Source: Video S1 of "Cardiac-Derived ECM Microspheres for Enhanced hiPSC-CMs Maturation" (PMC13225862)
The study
The authors make porous microspheres from decellularized pig heart extracellular matrix, grow cardiomyocytes derived from human induced pluripotent stem cells (hiPSC-CMs) on them, and compare these cells with cells on flat substrates, testing how the culture surface relates to their structure and function.

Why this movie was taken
It is the culture-plastic condition in a set of three calcium recordings at day 14 (tissue culture plate, flat matrix hydrogel, matrix microspheres). The hiPSC-CMs are on a standard tissue culture plate, with no matrix microspheres. They were gene-edited to express the calcium indicator GCaMP (GCaMP6f in one methods passage); green is brighter when calcium inside the cell rises. Contractions are spontaneous; no stimulation is described. Single panel, 512 x 512 pixels, no clock or scale bar. The methods state 100 frames per second for calcium videos, but many frames in this file are repeats, so its real timing is uncertain. Which of the two described microscopes was used is also not certain.

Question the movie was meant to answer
What do spontaneous calcium signals look like over time in these cells on culture plastic, and how do they compare from cell to cell?

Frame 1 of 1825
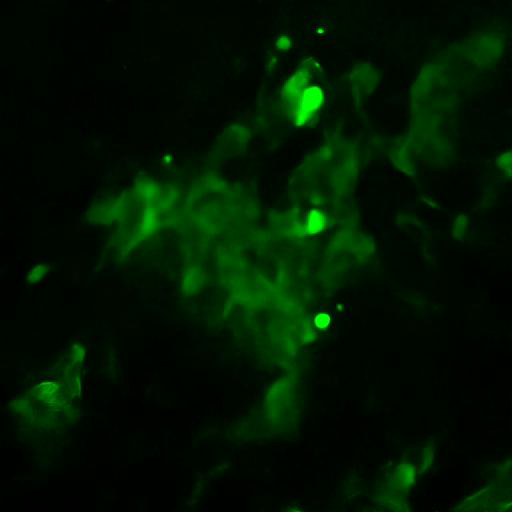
These heart muscle cells have settled on culture plastic as an irregular central sheet with several outlying islands, and most of them appear to be at low or moderate cytosolic calcium, probably between beats. In cardiomyocytes generally, an action potential opens L-type channels, the calcium entering triggers ryanodine receptors to release more from the sarcoplasmic reticulum, and the rise drives contraction. SERCA and the sodium-calcium exchanger then clear it; stem-cell-derived cells already depend on L-type entry, ryanodine-receptor stores and SERCA (PMC3069979). They are usually immature enough to fire on their own, and gap junctions let one cell's beat recruit its neighbours. GCaMP brightens as it binds calcium, so the recording tests whether cells fire, how regularly, and whether they fire together.

GCaMP is dim and diffuse across the central sheet, where cell borders blur together, suggesting close contact but not proving electrical coupling. The islands look separated by dark gaps, although cells with little indicator could bridge them. A few compact, rounded cells are far brighter; they may be calcium-overloaded or dying, or simply thick or rich in indicator. Fine bright lines in the outlying islands are too faint and noisy to be read as myofibrils. One frame cannot separate resting calcium from indicator level; only changes over time will.

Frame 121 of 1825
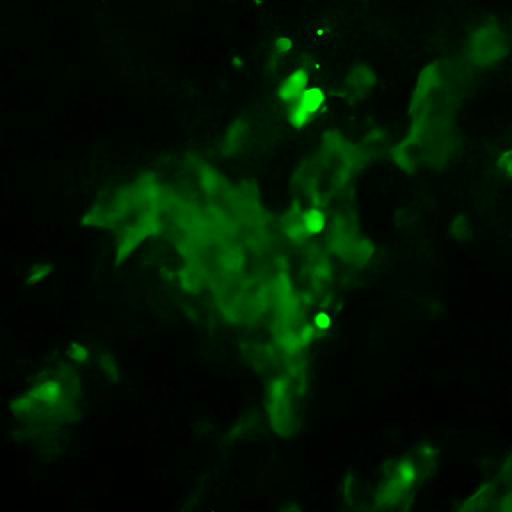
The central sheet fired one shared calcium transient and has now cleared it. GCaMP began to rise between frames 33 and 37, peaked at 41, fell by about half by 49 and was near its starting level by 57, supporting the earlier reading that the sheet began between beats. Such a pulse probably reflects sarcoplasmic reticulum release, then slower removal by SERCA and the sodium-calcium exchanger. The lower-left island rose with the sheet, and the upper-right cluster lit up just after it: at 37 the cluster was still near rest while the sheet was already half-way up, and by 41 it was fully bright. Gap junctions could explain joint firing with a short delay across the culture.

Other cells differ. The lower-right island peaked at 37 and again at 97, the second time without the sheet. One cell at the far edge stayed bright from 37 to 57, suggesting slower clearance. A small isolated cell pulsed at about 9, 57 and 97, so it probably has its own pacemaker, and a tiny cell near the top flashed at 77. The brightest rounded cells never pulsed clearly, consistent with sustained calcium or abundant indicator. Fine outlines vary between frames even at rest, so contraction cannot be read from them.

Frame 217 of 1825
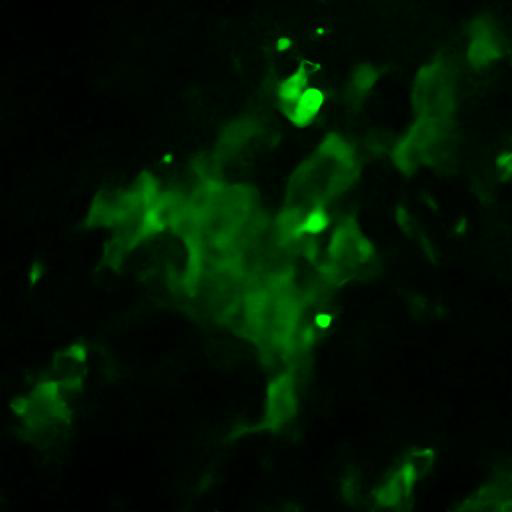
The sheet fired a second full transient and cleared it again. GCaMP rose between frames 121 and 125 and was intense from the left tip to the lower end at 125–129, as bright as in the first beat. It had largely fallen by 137 and was at rest by 141. The half-rise comes about 86 frames after the first, so the two beats release similar calcium as far as GCaMP can show, although the brightest areas saturate. The lower-left island and upper-right cluster lit up with the sheet again, as cells coupled to it would.

Other cells keep different timing. The small isolated cell beside the sheet pulsed at about 137 and 181, roughly every 40–44 frames, as a cell with its own pacemaker would. The lower-right island flared at 145 and 185, both after the sheet had cleared, so its earlier match with the sheet now looks like coincidence. The cluster's outermost cell fired with the sheet around 125 but again alone at 209, and the tiny top cell flashed at 181 while the sheet was quiet. The brightest rounded cells stayed bright throughout, again without a clear pulse.

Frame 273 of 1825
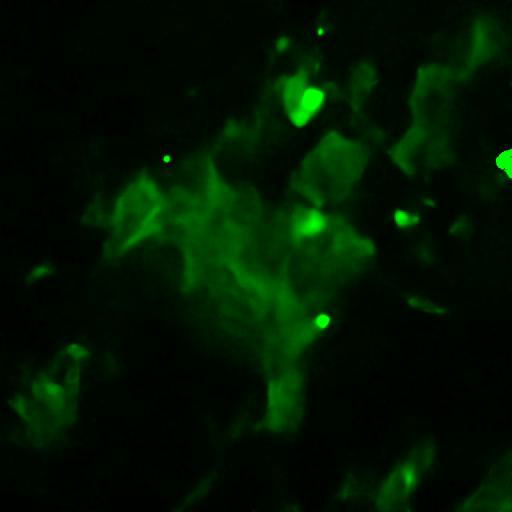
The sheet fired another strong shared transient and cleared most of it within about 12 frames. GCaMP rose from rest to intense by frame 221, peaked at 225 from the left tip to the lower end, was near resting level by 237, and stayed there. This comes about 97 frames after the second pulse, longer than the first gap of about 86, so the spontaneous rhythm is somewhat variable. Brightness was uneven within the sheet, which could mean different calcium release, indicator level or cell thickness.

The lower-left island and the upper-right cluster flared with the sheet again, which strengthens the case for coupling. At 221 the cluster was still less than half-way up while the sheet was already four-fifths up, so it again followed the sheet rather than leading it. The lower-right island instead peaked at 245, after the sheet had cleared, supporting independent timing. The small isolated cell pulsed around 225–237 and 261–277, consistent with its own faster pacemaker. The far-edge cell rose by 261 and remained bright at 273, again out of step and longer-lasting.

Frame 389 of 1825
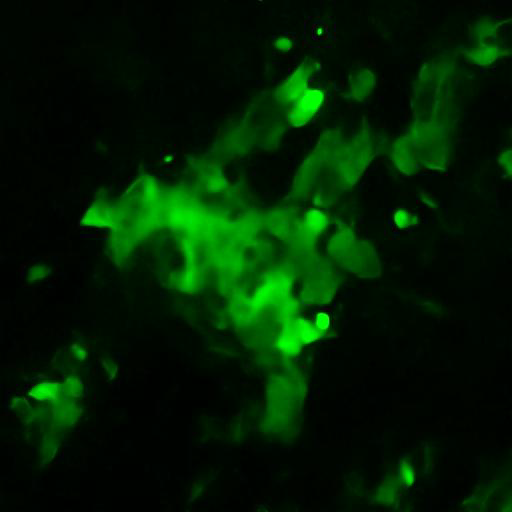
The sheet fired twice more and is now clearing the second pulse. GCaMP rose by frame 305, peaked at 309 and was near rest by 326; it rose again by 381, peaked at 385 and is already falling at 389. The two gaps are about 85 and 75 frames, so pacing is sustained but not clock-like. Such spacing fits cells that refill their calcium stores and then fire together.

The lower-left island flared with both beats, strengthening the case for coupling. At 305 the upper-right cluster was still at rest while the sheet was more than half-way up, and it lit up by 309, so activity probably reaches it from the sheet with a delay of no more than a few frames. The cluster's outermost cell again fired on its own at 289.

The small isolated cell pulsed around 309, 345 and 389, so it cycles roughly twice per sheet beat. Independent pacing remains likely, but two-to-one coupling is also possible. The lower-right island flared at 285 and 349, both while the sheet rested. The far-edge cell had dimmed by 305, confirming its calcium does clear. Fine outlines also vary during quiet periods, so contraction remains unreadable.

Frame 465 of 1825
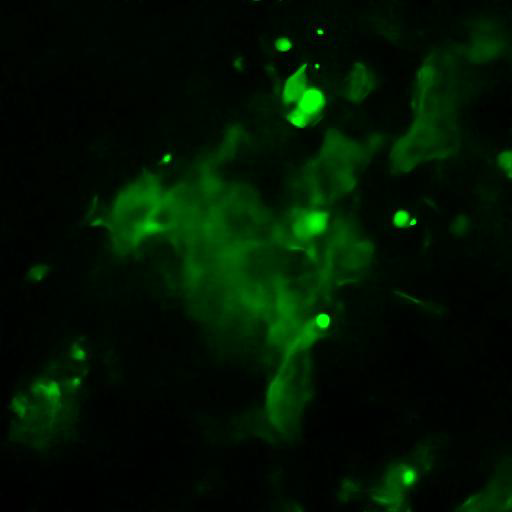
The sheet finished clearing its calcium and then rested, so the pulse at frame 385 was brief. GCaMP was at its resting level by about 397 and stayed low through 465. With no new beat for about 80 frames, this fits the earlier gaps of 75–97 frames, during which calcium stores probably refill and release channels recover.

The lower-left island dimmed with the sheet, again consistent with coupling. The small isolated cell kept its faster rhythm, bright at 389, dark by 405, then bright around 429 and 465, roughly every 36–40 frames. That is again about two pulses per sheet cycle, but a near two-to-one ratio alone does not show that one drives the other. The far-edge cell was bright from 397 to 417 and had faded by 425, again out of step and longer-lasting. The lower-right island flared at about 433, while the sheet was quiet, supporting its own timing. The small cell near the top flashed again around 425–433, also without the sheet, as yet another independent source would.

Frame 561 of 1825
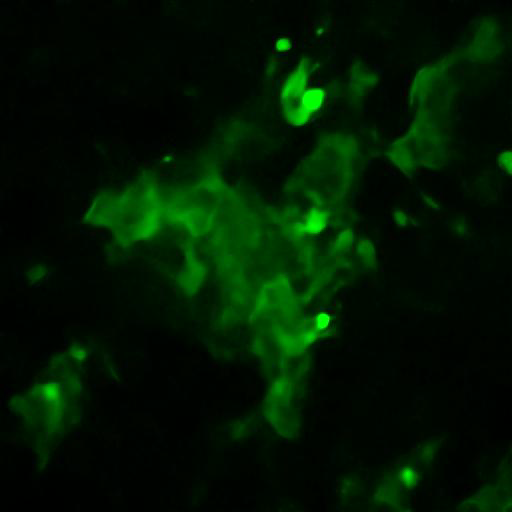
The sheet fired two full transients in this interval and has almost finished clearing the second. GCaMP rose between frames 465 and 469, stayed intense through 473 and was mostly down by 481. It was at rest through 545, jumped to full brightness at 549 and is near resting level again at 561, which is therefore the tail of a beat rather than the start of one. The gaps are about 88 and 80 frames. Each rise took no more than about 4–5 frames and each fall about 12, as expected if release is abrupt and removal slower.

The lower-left island and upper-right cluster joined both beats. The small isolated cell pulsed around 465, 501 and 545, so it was bright just before each sheet beat with one extra pulse between. It therefore still runs close to two-to-one with the sheet; coupling and two similar independent rhythms would look the same here. The lower-right island flared around 485 and 537, and a tiny cell near the top flashed at 529 while the sheet was quiet, so several calcium rhythms still coexist.

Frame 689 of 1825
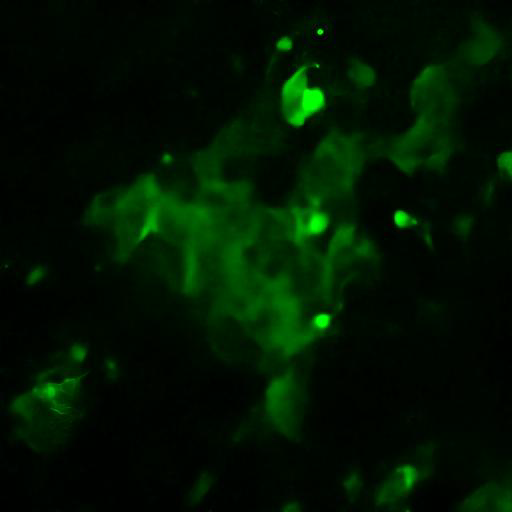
The sheet rested, fired one more shared transient and cleared most of it just as quickly. GCaMP was low through frame 617, half-way up at 621, intense through nearly the whole sheet at 625, near resting level by 637 and low through 689. This came about 75 frames after the beat at 549 and reached the same brightness as earlier beats. The rise took only a few frames, consistent with rapid, coordinated calcium release.

Activity did not reach all cells at once. At 621 the upper-right cluster was still at rest while the sheet and lower-left island were already rising, and by 625 it was fully bright. That order supports spread from the sheet to the cluster. The lower-right island did not join; it flared around 597 and 645. The small isolated cell pulsed around 581, 621, 653 and 685, again with one pulse close to the sheet's beat. The far-edge cell had another long pulse from 577 to 597, while the sheet rested, and two tiny top cells flashed around 649. Calcium activity therefore remains only partly synchronized.

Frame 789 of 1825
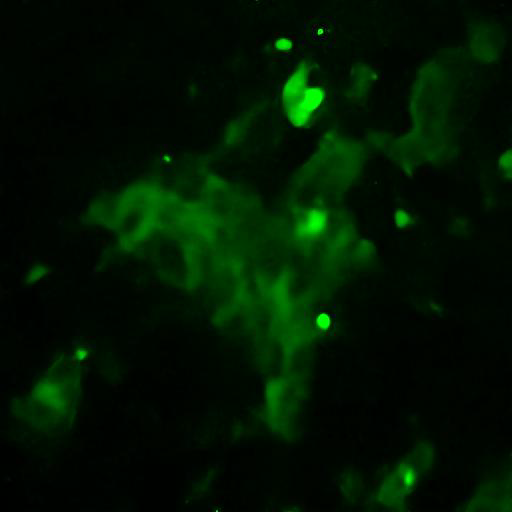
The sheet fired another shared transient and had cleared it within about 16 frames, so synchronized release and fast removal are both holding up. GCaMP was intense from the left tip to the lower end at frames 701–705, about 78 frames after the last pulse, then low from 717 through 789. It was no brighter than earlier beats, and the brightest areas saturate, so the size of release cannot be compared. Round dark spots inside the lit cells are probably nuclei, which would fit a mainly cytosolic indicator.

The lower-left island and upper-right cluster lit up with the sheet again, as did cells along its upper margin, further supporting coupling. The lower-right island brightened at 701 too, but it also fired at 761 while the sheet rested, so the match is probably coincidence. The small isolated cell was dim at 706 and pulsed around 725, 753 and 797, so this time no pulse accompanied the sheet's beat. Its near two-to-one alignment has slipped, which favours its own pacemaker.

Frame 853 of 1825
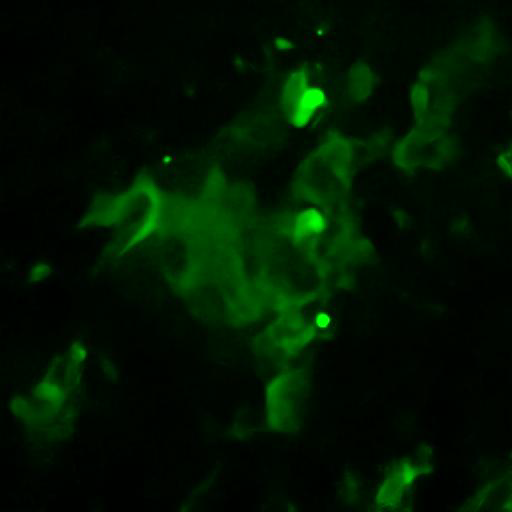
The sheet fired another shared transient and cleared most of it within about 12 frames, so fast calcium removal persists. GCaMP rose by frame 793, peaked at 797 through most of the sheet, fell sharply by 809 and stayed low through 853, the quiet phase when stores probably refill. The gap from the last beat was about 92 frames, one of the longer ones. Round dark spots ringed by bright GCaMP again look like nuclei in a mainly cytosolic signal.

The lower-left island and upper-right cluster rose and fell with the sheet, the cluster again slightly later, consistent with coupling. The lower-right island stayed at rest during this beat and flared at 813. The small isolated cell pulsed around 797, together with the sheet, and again around 837. Since it had missed the previous beat altogether, its phase relative to the sheet is shifting, which still favours independent pacing. The left tip's curved edge looks sharp at 853 while calcium is low, but fine outlines vary from frame to frame at rest, so it is not evidence of movement or of a new beat.

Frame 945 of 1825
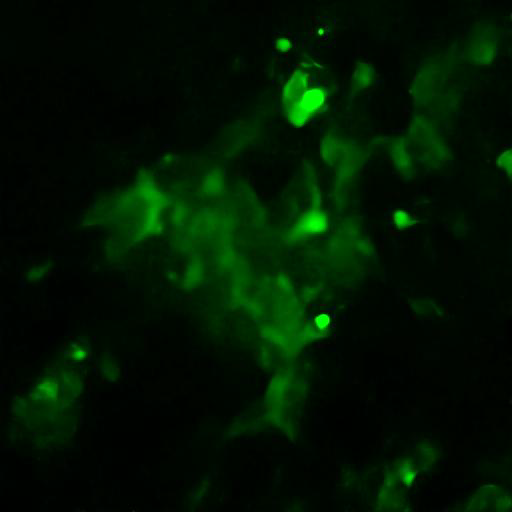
The sheet fired another strong shared transient, sooner than expected, so its rhythm is uneven. GCaMP surged at frames 865–869, only about 71 frames after the pulse at 797 and following a gap of about 92. Repeated frames could distort the spacing, but beat-to-beat variation would also fit spontaneous pacemaking, possibly with a changing lead site. Calcium was near resting level by 881 and stayed low through 945, so fast removal persists and the early beat did not begin a visibly faster run.

The lower-left island and upper-right cluster rose and fell with the sheet, again supporting coupling. The lower-right island flared at 857, just before the sheet fired, and was dim at 865 and through the rest of the interval, confirming its separate timing. The small isolated cell pulsed around 877 and 905 and again from 941. Between the last two, at 925–929, a different cell just beyond it flashed brightly, the first clear pulse from this outer neighbour, so the two must be told apart. Two small top cells flashed around 909–913 while the sheet rested.

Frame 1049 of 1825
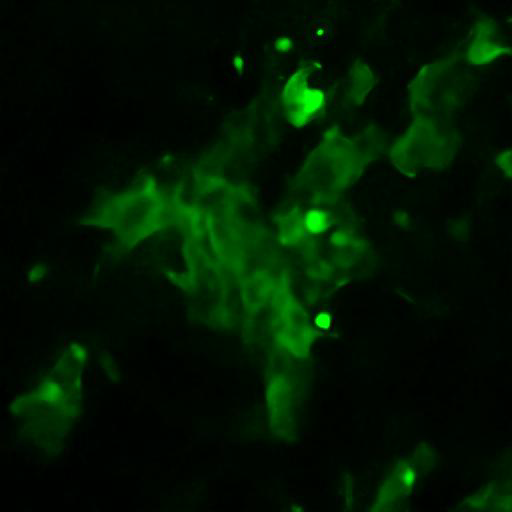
The sheet fired and cleared two more shared transients, so coordinated release is still reliable. GCaMP was intense at frames 957 and 1033–1037, low by 980 and through 1029, then mostly cleared by 1049. The last four gaps are about 92, 71, 92 and 76 frames. Long and short cycles therefore alternate here, which could reflect alternating recovery of the pacemaker or simply chance in a variable rhythm.

The lower-left island and upper-right cluster joined both beats. At 1033 a fine process brightens between the sheet's left side and the lower-left island while calcium is still rising, a plausible anatomical bridge for their coupling, though gap junctions cannot be seen. The lower-right island fired at 957–961 but stayed at rest at 1033–1037, having fired alone at 1005, so its match with the first beat is probably coincidence.

The small isolated cell pulsed around 949, 985 and 1021, every 36 frames or so, and was dim during both sheet beats, again favouring its own pacemaker. At 1049 it is dim, as expected shortly before its next pulse is due. The tiny top cell flashed at 1045–1049.

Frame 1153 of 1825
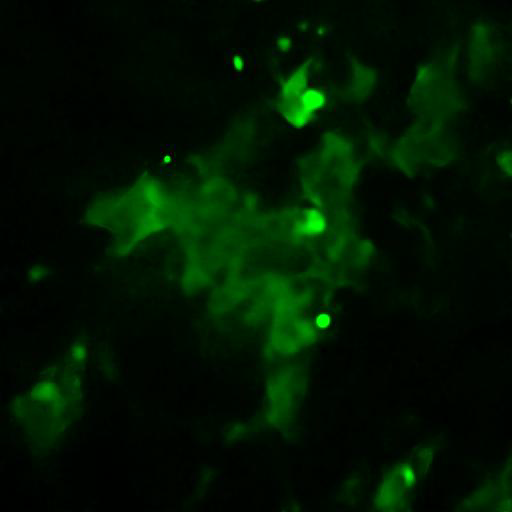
The sheet fired one full shared transient and has cleared it again. GCaMP was at rest through frame 1117, intense from the left tip to the lower end at 1121–1125, half down by 1129 and near rest by 1137. This beat came about 88 frames after the last one, so there was no pause in the sheet's pacemaking, and another long cycle followed a shorter one. The lower-left island and upper-right cluster rose and fell with it, as coupling predicts.

The small isolated cell also kept firing, around 1057, 1093 and 1137, about 36–44 frames apart. It was not visibly reset by the sheet's beats, which favours its own pacemaker. The lower-right island flared at 1057, 1105 and 1141, each time off the sheet's beat. One tiny cell near the top flashed at the start of this interval and again at 1153, while the sheet was quiet, consistent with a slower independent rhythm. The brightest rounded cells still show no clear pulse.

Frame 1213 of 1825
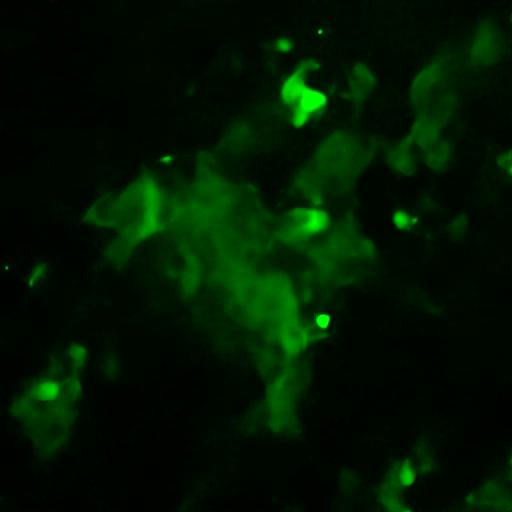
The sheet fired another strong shared transient, rising from rest at frame 1193 to intense GCaMP at 1201 and back to near rest by 1213. The rise took only a few frames and the fall about 12, so both release and removal remain fast. This pulse comes about 77 frames after the one near 1121, an ordinary cycle length.

The lower-left island, the upper-right cluster and the cells along the sheet's upper margin brightened with it, again supporting coupling. At 1197 the sheet was already near its peak while the cluster was only about half-way up, so the cluster again followed. The lower-right island was bright at 1189, before the sheet fired, and so keeps separate timing.

The small isolated cell pulsed around 1173 and again from 1209, dim between, so it keeps its rhythm of about 40 frames. The bright pulse at 1189–1193 belonged to its outer neighbour, which fires only rarely. One rounded top cell flashed at 1173, with the sheet quiet, and again at 1201.

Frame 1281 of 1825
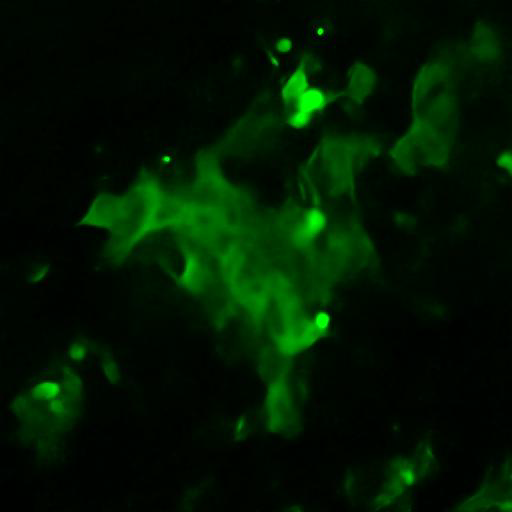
The sheet fired another strong shared transient and cleared most of it within about 12 frames. GCaMP was low from frame 1213 through 1258, intense from the left tip to the lower end at 1269–1273, and only slightly above its earlier level at 1281, probably the tail of calcium removal. This beat came about 72 frames after the one at 1201, itself a cycle of about 77 frames. Two short cycles in a row argue against strict long-short alternation and fit variable spontaneous pacing better.

The lower-left island, the upper-right cluster and the band of cells along the sheet's upper margin rose and fell with it, again supporting coupling. The lower-right island stayed at rest during the beat and had flared at 1229, keeping its own timing. The small isolated cell pulsed around 1217 and 1261, about 44 frames apart, and was dim between. Its second pulse began before the sheet fired, so the sheet did not trigger it. The tiny top cell flashed at about 1273, close to the sheet's beat, but its earlier flashes fell at other phases.

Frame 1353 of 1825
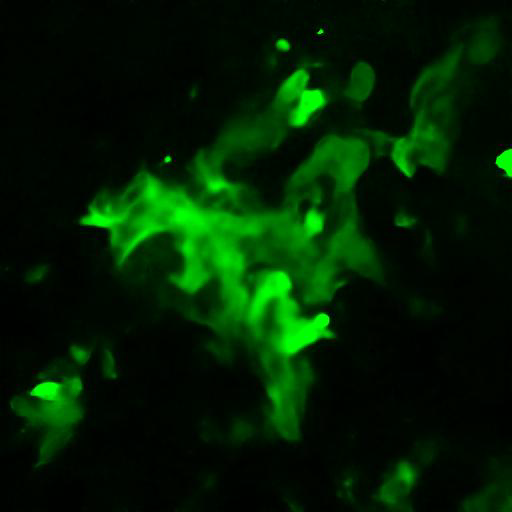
The sheet cleared its last calcium pulse, rested and has fired again. GCaMP stayed low from frame 1293 through 1341, was rising at 1345 and peaked at 1349; at 1353 it is still bright from the left tip to the lower end but already falling. This beat comes about 77 frames after the previous one, near the average cycle and after a shorter one of 72, which fits variable spontaneous pacing around a common mean.

The lower-left island and upper-right cluster brightened with it, the cluster again later: at 1345 it was about a third of the way up while the sheet was four-fifths up. A faint process now seems to join that cluster to the band along the sheet's upper margin, a possible route for coupling. The far-edge cell has also become very bright at 1353, but it has usually fired without the sheet, so this may be coincidence. The lower-right island peaked at 1301 instead.

The small isolated cell was bright at 1293–1309 and around 1341, so its own rhythm continues. Its outer neighbour flashed at 1293–1301 and faded by 1305, a separate and much rarer source.

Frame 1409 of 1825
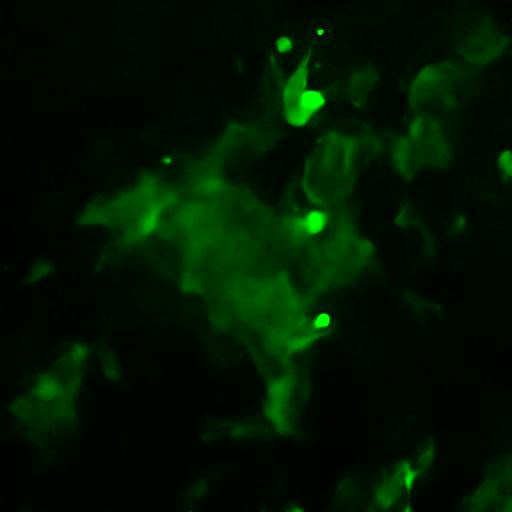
The sheet cleared its last pulse and then rested, so calcium removal stays fast while the next beat is still pending. GCaMP fell from its peak near frame 1349 to near resting level by 1361, about 12 frames, and stayed low through 1409, only about 60 frames after the pulse. That pause is shorter than even the shortest cycle so far, about 71 frames, and stores and release channels are probably still recovering.

The lower-left island and upper-right cluster dimmed with the sheet, again consistent with coupling. The far-edge cell was still very bright at 1362, after the sheet had cleared, fitting its longer transients. The lower-right island flared around 1377 and two small top cells at 1397–1401, all during the sheet's rest, so independent rhythms persist.

Beside the sheet, the two small neighbours separate clearly: the outer flashed at 1357–1365, the inner at 1385–1405. The inner cell's gap from its last pulse near 1341 was about 56 frames, its longest, so its pacemaker also varies.

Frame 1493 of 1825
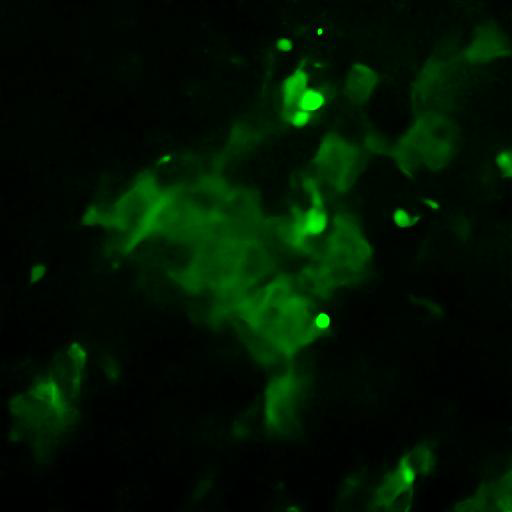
The sheet fired another strong shared transient and cleared most of it within about 16 frames, so its coordinated release and fast removal persist. GCaMP was low at frame 1423, peaked at 1433 from the left tip to the lower end, and was near resting level from 1449 through 1493. This pulse comes about 84 frames after the last, after gaps of about 77 and 72, so cycle length still varies. The lower-left island and upper-right cluster brightened with it, as coupling would predict, the cluster again slightly later.

The lower-right island peaked at 1425 and 1461, on either side of the sheet's beat. With its flare at 1377, those gaps are about 48 and 36 frames, so it has its own pacemaker, though not a very regular one. The cluster's outermost cell also fired alone at 1461.

Beside the sheet, the inner small cell was bright at 1441–1457 and again at 1485–1493. Its outline shows no reliable shortening as calcium rises, so its contraction cannot be judged.

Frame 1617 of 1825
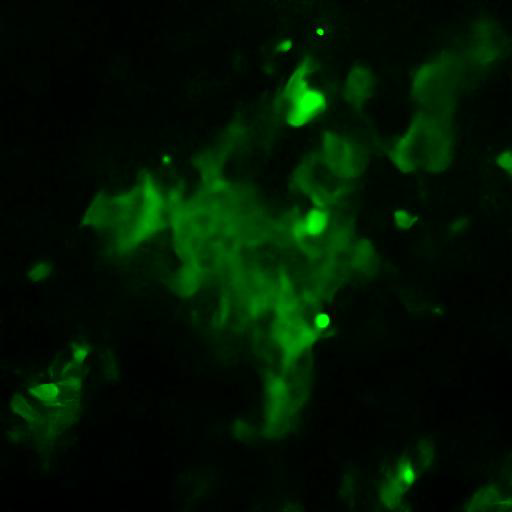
The sheet fired two more shared transients and cleared each within about 12–16 frames. GCaMP was intense at frames 1525–1529, low by 1541 and through 1596, then intense from the left tip to the lower end at 1601–1605 and largely down by 1617. These beats follow gaps of about 95 and 76 frames, so the rhythm remains variable around a mean of about 82.

The lower-left island and upper-right cluster joined both beats. The cluster's outermost cell, however, brightened at 1597 just before the sheet fired and had not joined the earlier beat, so it is not reliably captured. The lower-right island flared around 1517 and 1581 and was at rest during both sheet beats, consistent with an irregular rhythm of its own. The far-edge cell had another long pulse, already bright at 1513, before the sheet fired, and fading after 1529. The outer small neighbour flashed at 1505, while the sheet rested.

The inner small cell pulsed around 1533, 1569 and 1609, overlapping both sheet beats with one extra pulse between. Temporary two-to-one coupling is possible, but its earlier drift favours two independent rhythms briefly aligning.

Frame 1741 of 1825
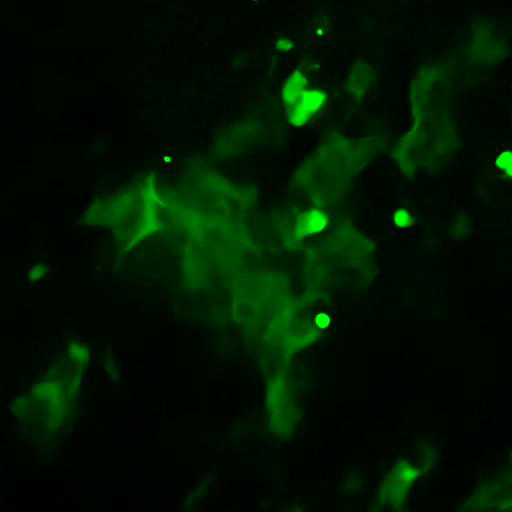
The sheet fired another strong shared transient and cleared most of it within about 16 frames. GCaMP was low at frame 1677, peaked at 1681 from the left tip to the lower end, and was near resting level from 1697 through 1741. This beat comes about 80 frames after the last one, close to the mean cycle. The lower-left island and upper-right cluster brightened with it, again as coupling predicts.

The lower-right island flared at 1625, while the sheet rested, and again at 1685, just after the sheet's peak. Given how often it has fired off the beat, this match is what chance would produce and is weak evidence for coupling.

The inner small cell pulsed around 1649, 1697 and 1741, about 44–48 frames apart. Its pulse now peaks after the sheet has cleared, so the recent alignment has slipped, favouring independent pacing. Its outer neighbour flashed only around 1657, and the tiny top cell at 1645. The far-edge cell stayed bright from 1721 to 1741 while the sheet rested, consistent with its longer transients.

